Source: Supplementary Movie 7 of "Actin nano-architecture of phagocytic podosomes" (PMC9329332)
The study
The authors use super-resolution microscopy to examine podosomes, actin-rich adhesion structures, in macrophages. They use frustrated phagocytosis: cells are placed on glass printed with small disks of IgG antibody (about 3-3.5 µm across, centres 8 µm apart) and try to engulf the disks, which stay attached to the glass. In this model podosomes form around the edges of the disks.

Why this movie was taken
It adds live imaging of microtubules to the description of actin and other proteins at these sites. A RAW 264.7 mouse macrophage expresses EMTB-EGFP, the microtubule-binding domain of ensconsin, which marks microtubules (cyan), and Lifeact-Halo labelled with Janelia Fluor 549, which marks F-actin (magenta). The IgG is not shown. It is a single merged view by TIRF-SIM, which images only the part of the cell close to the glass. Frames are 2 s apart, for 1 min 18 s; the clock reads min:s. Scale bar 5 µm.

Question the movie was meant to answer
Where are microtubules relative to the podosomes around the IgG disks, and how do they behave over time?

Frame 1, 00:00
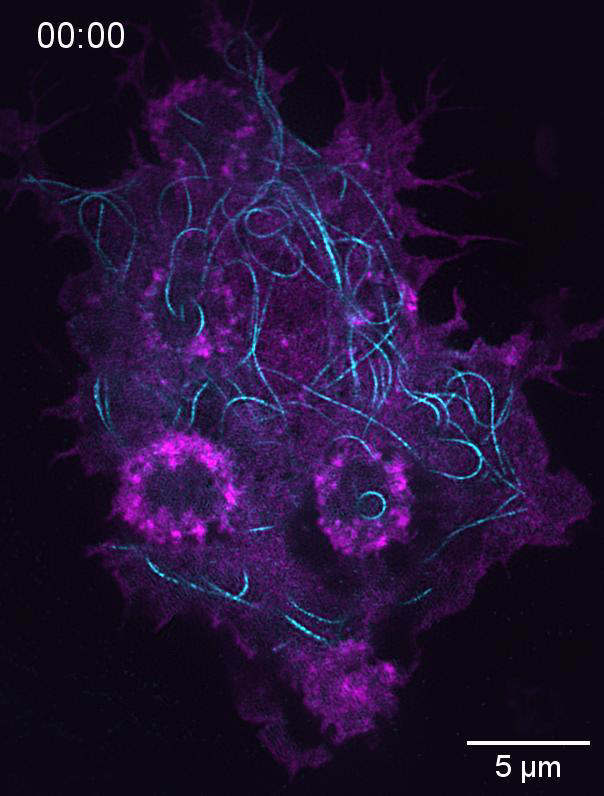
This macrophage is trying to swallow IgG disks it cannot lift from the glass. Normally, Fcγ receptors bind IgG and signal for Arp2/3-driven actin assembly, so a cup closes around the target. Here closure is blocked, and the stalled machinery organises into podosomes, each an actin core anchored by integrins and linked to its neighbours. Microtubules are known from other work to carry vesicles and proteases to podosomes and to influence their turnover. The movie asks whether they reach these sites, and whether they stay.

The cell has already engaged several disks. Lifeact marks rings of punctate F-actin, probably podosome clusters, around actin-poor centres. Two neighbouring rings are dense and nearly complete, others are patchier, and at one end of the cell actin fills a compact patch, perhaps a site at a different stage. Thin actin-rich protrusions fringe the edge.

EMTB-marked microtubules run along the ventral cortex, many bent into arcs and loops, as expected when motors or growth against obstacles buckle them. Some enter the rings: one curls tightly inside a dense ring, and others hook into a patchier one. The other dense ring's centre has none visible. Since TIRF shows only the membrane-proximal layer, apparent ends may simply be where microtubules rise out of view.

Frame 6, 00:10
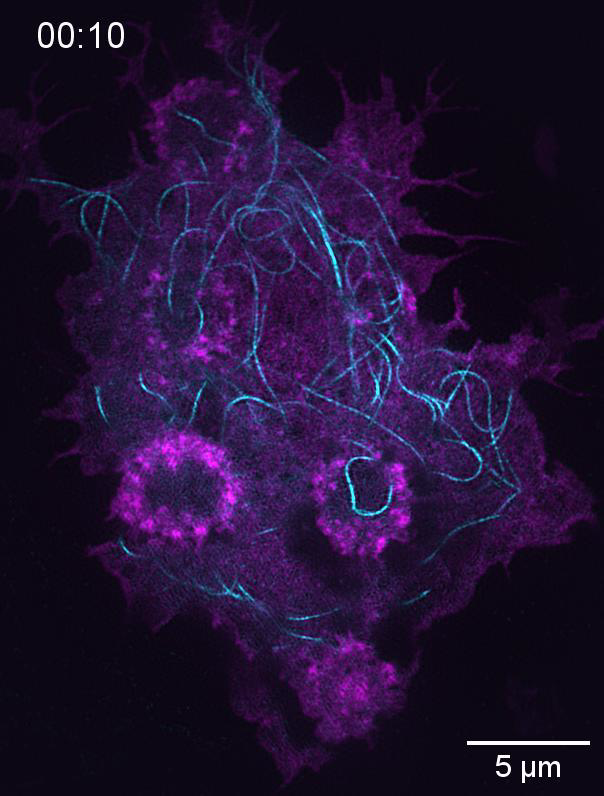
A microtubule inside one dense podosome ring is uncoiling against the ring's inner edge, and this is the clearest event so far. The tight curl, about 1.2 µm across, opens within seconds into a loop roughly 2 by 2.4 µm. Its visible length about doubles, and most of the gain, roughly 2.3 µm, comes in the 2 s between 00:04 and 00:06. More than 1 µm/s is too fast for plus-end growth alone, so motor-driven sliding, or more of the filament settling into the TIRF layer, must contribute. The whole loop widens, as a stiff polymer would when extra length is fed in and its bend relaxes. It stays mostly within the actin-poor centre, and from 00:08 one end reaches the podosome belt and leaves the loop open there, so the belt may confine it.

At the uppermost ring, a microtubule also extends further across the centre. The neighbouring dense ring's centre still shows none. The actin rings barely change, so microtubules are remodelling much faster than the podosome arrangement around them.

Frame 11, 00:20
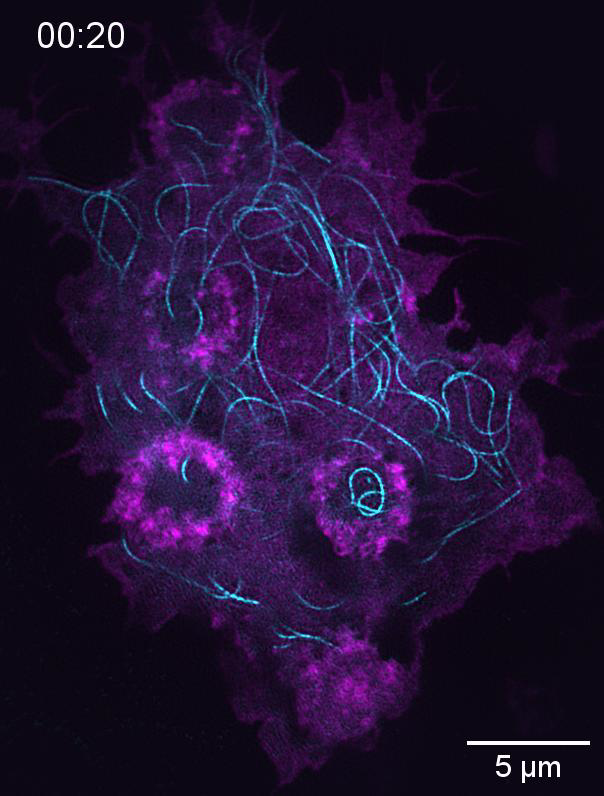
The microtubule in the dense podosome ring is coiling up again, so the uncoiling in my last note was a temporary opening, not a lasting relaxation. Within about 2 s the open loop closes and a segment appears inside it. By 00:20 this segment forms a second, smaller turn, while the outer loop has tightened to about 1.4 by 1.9 µm. Coiling against the filament's stiffness needs a force: motors sliding it, or continued growth in a confined space, probably drive it. Part of the inner turn may also be filament descending into the TIRF layer.

The neighbouring dense ring now has a microtubule too. A curved segment about 1 µm long appears just inside its podosome belt at 00:14 and persists to 00:20 with little further extension. Such an abrupt arrival suggests a filament dipping toward the membrane, though fast growth is possible. Both dense rings are therefore accessible to microtubules, while their actin belts stay largely unchanged.

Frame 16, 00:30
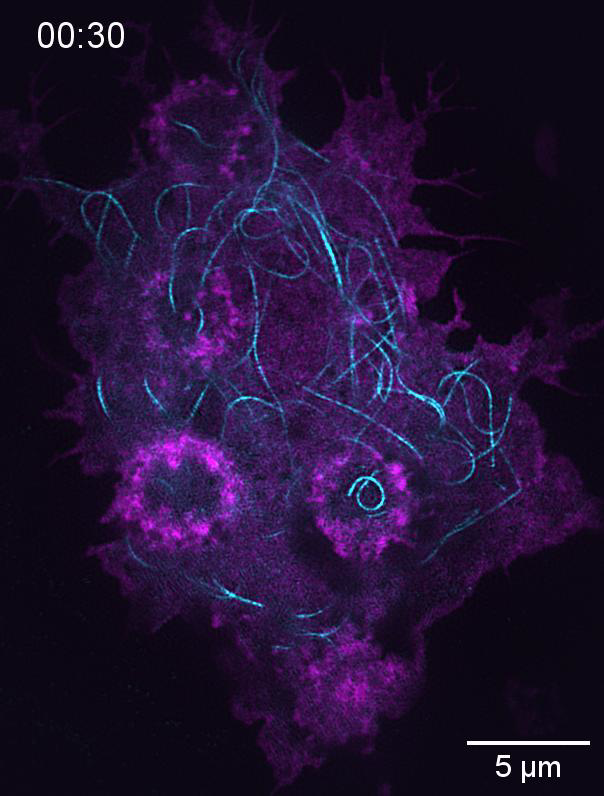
The coiled microtubule in the dense podosome ring is unwinding by one turn, and it seems to slide along its own curved path. Its inner turn opens into a hook by 00:22, straightens across the loop by 00:26, and its tip pokes past the loop's top by 00:28. Meanwhile the loop's other side comes free as a tail, leaving a single turn about 1.2 µm across. Growth alone would not move both ends, so membrane-anchored motors are probably gliding it. Visible length also falls from about 7 to 5 µm, so some of it has depolymerised or lifted out of the TIRF layer.

The neighbouring ring loses its microtubule: the segment thins at 00:26 and is almost gone at 00:28, a stay of about 12 s. Such a quick loss fits lifting away, though rapid shrinkage is possible.

Actin is changing too, in the patchier ring. A new Lifeact punctum about 0.4 µm wide appears in its actin-poor centre at 00:22 and brightens more than threefold by 00:30, probably a podosome core assembling inside the ring. Two microtubules lie about 0.6 µm from it, but nothing shows that they triggered it. The belts themselves persist, so over seconds they do not depend on a continuously visible ventral microtubule.

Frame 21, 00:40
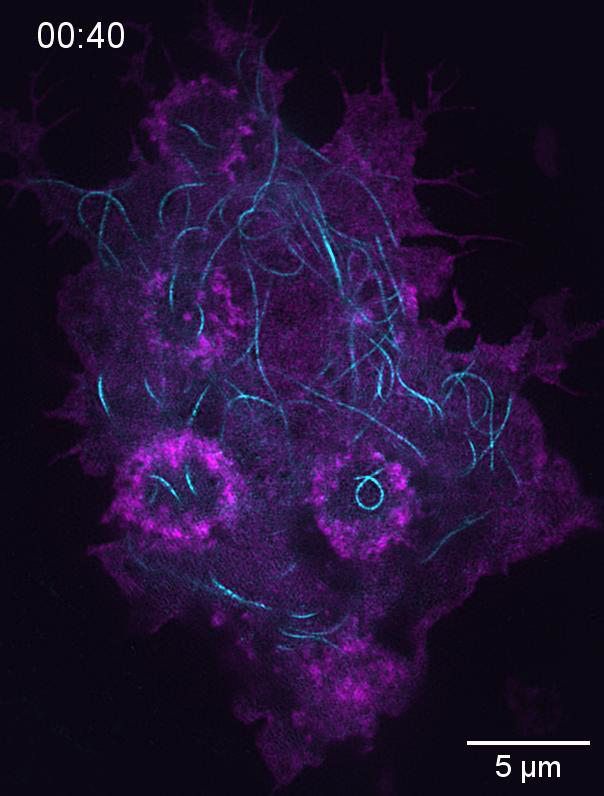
Microtubules are returning to the neighbouring dense podosome ring, so its centre is visited repeatedly rather than once. Only about 4 s after the earlier segment vanished, a new one appears at 00:32 and brightens. A second, faint at first, becomes bright by 00:36 with a shorter third beside it, and at 00:40 the two main ones are roughly 1.2 and 1.6 µm long. None visibly connects to a filament crossing the podosome belt, which favours filaments dipping into the TIRF layer from above, though growth down toward the membrane could look the same.

In the other dense ring, the coiled microtubule holds its single turn, about 1.2 µm across, while its free tail shortens by about 0.5 µm and its opposite tip creeps toward the podosome belt. Opposite movement of the two ends fits a filament sliding through its own loop, perhaps with some depolymerisation or lifting. Holding so tight a bend implies continuing restraint, perhaps by membrane-anchored motors or linkers.

Near the cell edge, a sharply kinked microtubule comes apart at its corner at 00:36. One arm is almost gone by 00:38 while the other stays in place up to the former corner. It may have broken at the strained bend and lost the freed arm by depolymerising, or that arm lifted away. The actin belts again barely change.

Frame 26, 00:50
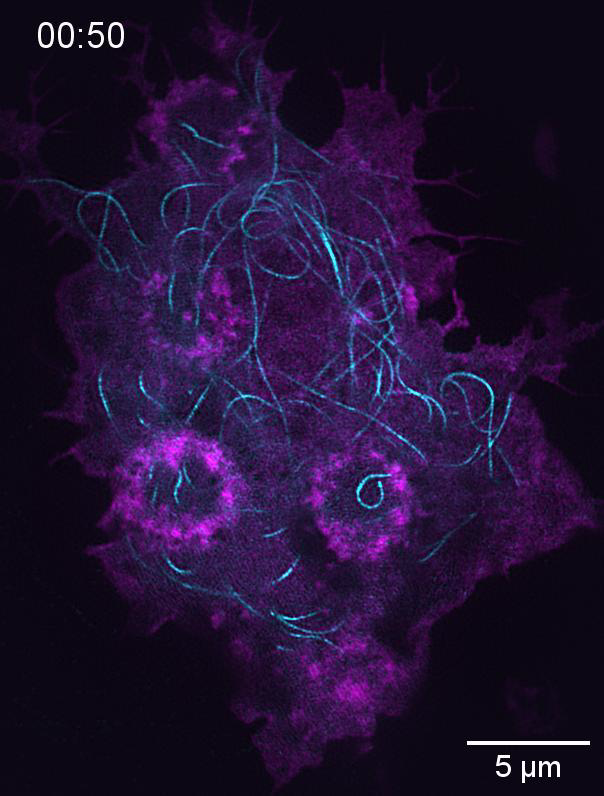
The coiled microtubule in the dense podosome ring is opening at its inner end while its free tail is held at the podosome belt. The tail reaches the belt's inner edge by about 00:44, then swings along it with almost no further advance. By 00:50 the other end has drawn back from the crossing, leaving an open hook. A tip that stalls at the belt supports dense actin acting as a local barrier. The inner end could be sliding, depolymerising or lifting out of the TIRF layer.

In the neighbouring ring, one microtubule bends into an arch by 00:46. Within 2 s the arch disappears, leaving an S-shaped filament beside shorter segments. Breakage is possible, but lifting of the crest explains it as well.

Short microtubule segments also appear in the cortex outside the rings, so filaments come and go at the membrane generally, not only at podosomes. The curved filament in the patchier ring fades, while both dense actin belts persist.

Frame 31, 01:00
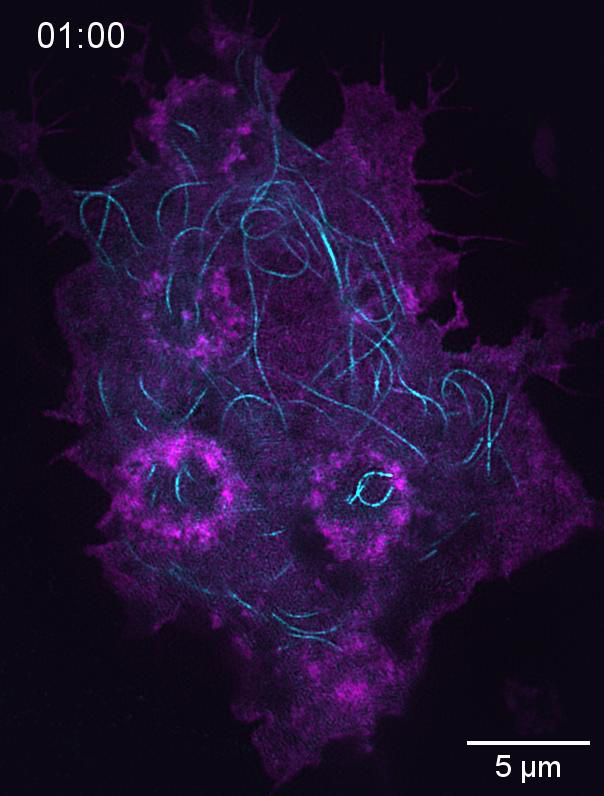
A second microtubule separates from the side of the coiled one in the dense podosome ring. The hook widens by 00:54, and at 00:56 a tip leaves it at a sharp angle on the side away from the belt contact. By 01:00 a short, straight filament lies against the loop there and projects beyond it with a split end, and together they span about 1.9 by 1.4 µm. The loop's own arc runs unbroken beneath it, and EMTB signal is roughly doubled only where they overlap, so this looks like two filaments rather than one that has snapped. The short one may have grown along the loop, slid out of it, or dipped into the TIRF layer. One end of the hook still abuts the podosome belt.

In the neighbouring ring, the S-shaped microtubule straightens into one smooth arc, so its bending strain relaxes. Microtubules have been visible there since 00:32, longer than the first 12 s visit.

A microtubule reaching into a peripheral protrusion retracts about 2 µm from 00:50 to 01:00, a steady 0.2 µm/s or so that fits catastrophe and depolymerisation. In the uppermost ring, the filament spanning the centre opens a gap at 00:52, and the piece nearer the far belt is gone by 00:56. It could have broken, or two overlapping filaments parted. The actin belts persist.

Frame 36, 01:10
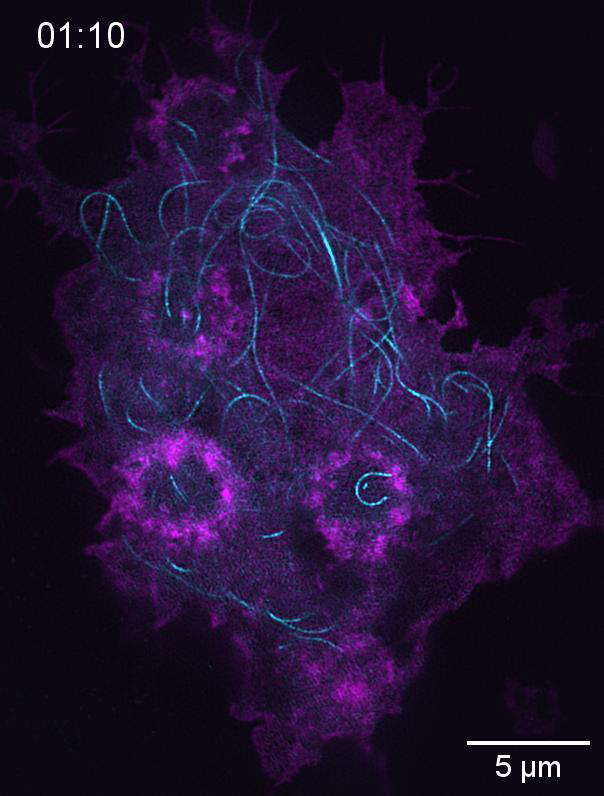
The coiled microtubule in the dense podosome ring is losing the short filament that overlapped it while its main bend stays. The end projecting past the loop shortens or fades from 01:04 and is gone by 01:08, leaving a short piece inside the loop that shrinks to a spot by 01:10. What remains is a smooth open hook about 1.4 µm across, with one end still at the belt. The overlapped stretch drops back to the brightness of the rest of the hook, as expected if one of two filaments has left. Sliding, depolymerisation or lifting could each remove it; the bend's persistence again implies restraint.

In the neighbouring ring, the smooth arc holds until 01:06, then thins within about 4 s to a nearly straight segment roughly 1.2 µm long, while its short companions fade. At 01:08 the fading arc and a fainter strand at another angle are both visible, so a different filament may be replacing it, although release of bending strain is possible. Just outside that ring, a faint microtubule curves along the belt's outer side. Actin belts remain largely unchanged.

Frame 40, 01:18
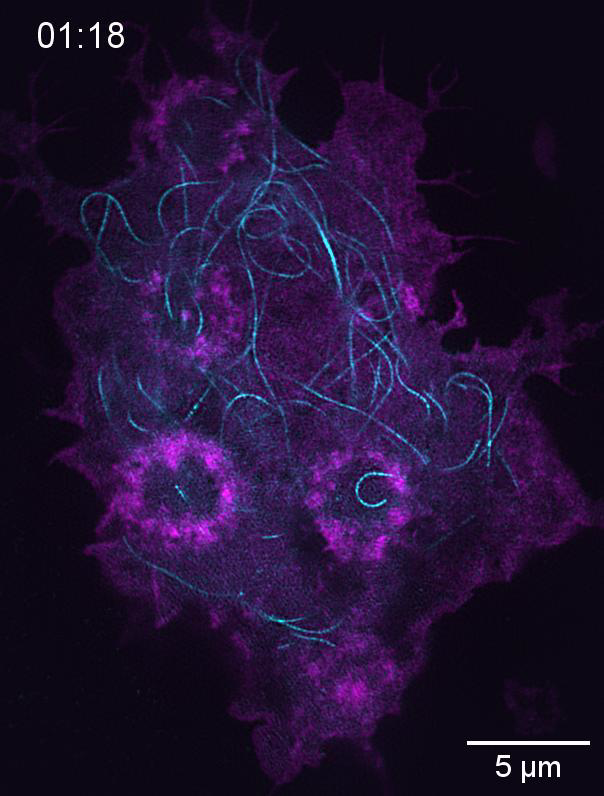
The microtubule in the dense podosome ring has settled into a stable hook. The leftover spot inside it is gone by 01:12, but the bend stays about 1.4 µm across with one end at the belt. The persistence of so tight a curve without overlapping ends implies restraint along the filament, probably by membrane-anchored motors or linkers.

In the neighbouring ring, the remaining segment holds until 01:16, then shortens from about 1.2 to 0.8 µm by depolymerising or lifting away. Microtubules have nonetheless been visible there since 00:32. In the uppermost ring, the old filament fades almost completely, while a different one becomes clear just inside the belt by 01:12 and stays, so occupancy passes from one microtubule to another. Two in the patchier ring remain, beside the actin punctum that formed in its centre.

Over the whole movie, microtubules repeatedly occupy the actin-poor centres, bending and turning over within seconds. The podosome belts keep their places, although the puncta within them rearrange gradually over the minute. Whether microtubules deliver cargo or regulate the podosomes cannot be judged here.

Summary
This macrophage has engaged IgG disks it cannot internalise, so its phagocytic actin is held in rings of punctate F-actin, probably podosomes, around actin-poor centres. Microtubules enter these centres and change within seconds, while the actin belts keep their places and their puncta rearrange only gradually. In one dense ring, a tight curl (00:00) opens by 00:10, coils to two turns by 00:20 and returns to one by 00:30. It then opens, is joined along one side by a short second filament around 01:00, and finishes as a hook about 1.4 µm across, one end at the belt. Motor sliding, growth and shrinkage, and movement through the TIRF layer could all contribute. The neighbouring centre starts without visible microtubules, receives one from 00:14 to about 00:26, and is occupied again from 00:32 to the end. Patchier rings also contain microtubules, some hooked inside for most of the movie. In one of them a new actin punctum, probably a podosome core, assembles in the centre between 00:22 and 00:32 and persists. A microtubule in a peripheral protrusion retracts about 2 µm from 00:50 to 01:00. Because the belts outlast individual visits, they do not need a continuously visible ventral microtubule over this timescale.

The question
Partly answered. Microtubules lie mostly in the actin-poor centres, inside the podosome belts, and along the cortex between rings; from about 00:44 to the end, one end meets a belt's inner edge. Their behaviour is clear: they coil, open, appear and disappear within seconds. The frames at 00:00, 00:10, 00:20, 00:40, 01:00 and 01:18 show this best. How they arrive is unclear, because TIRF cannot separate growth and shrinkage from movement toward or away from the glass. The study's EB3 movie (Supplementary Movie 8) shows that growth can occur there: in another cell, a plus end grows at roughly 0.3 µm/s around a loop about 1.3 µm wide inside a podosome ring. Contact with individual podosomes is not resolved in this merged view, and with no perturbation, any effect on podosomes is untested.

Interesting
1. A microtubule stays bent to a radius of about 0.6–0.7 µm, although microtubules are stiff. Membrane-anchored motors, linkers or a damaged lattice could restrain it; in epithelial cells, dynein bends microtubules by pushing them against transient pinning points (PMC4790857), and the belt contact might be one. I am confident of the bend, not the cause; EMTB expression might also contribute. Acute dynein or kinesin inhibition, with another tubulin label, would test this.

2. Segments appear in a dense ring's centre without a visible path across its belt (00:14, 00:32). They may descend from above, with the belt blocking entry along the membrane. Confidence is moderate. Fast 3D imaging of EMTB and EB3 together, with and without Arp2/3 inhibition, could distinguish the routes.

3. The compact actin patch shows no clear microtubules inside it, though several run along its margin (00:20 to 01:18). Denser actin or an earlier engagement stage may exclude them. Confidence is low, from one site. Imaging labelled IgG from first contact would show whether microtubule entry follows clearing of central actin.

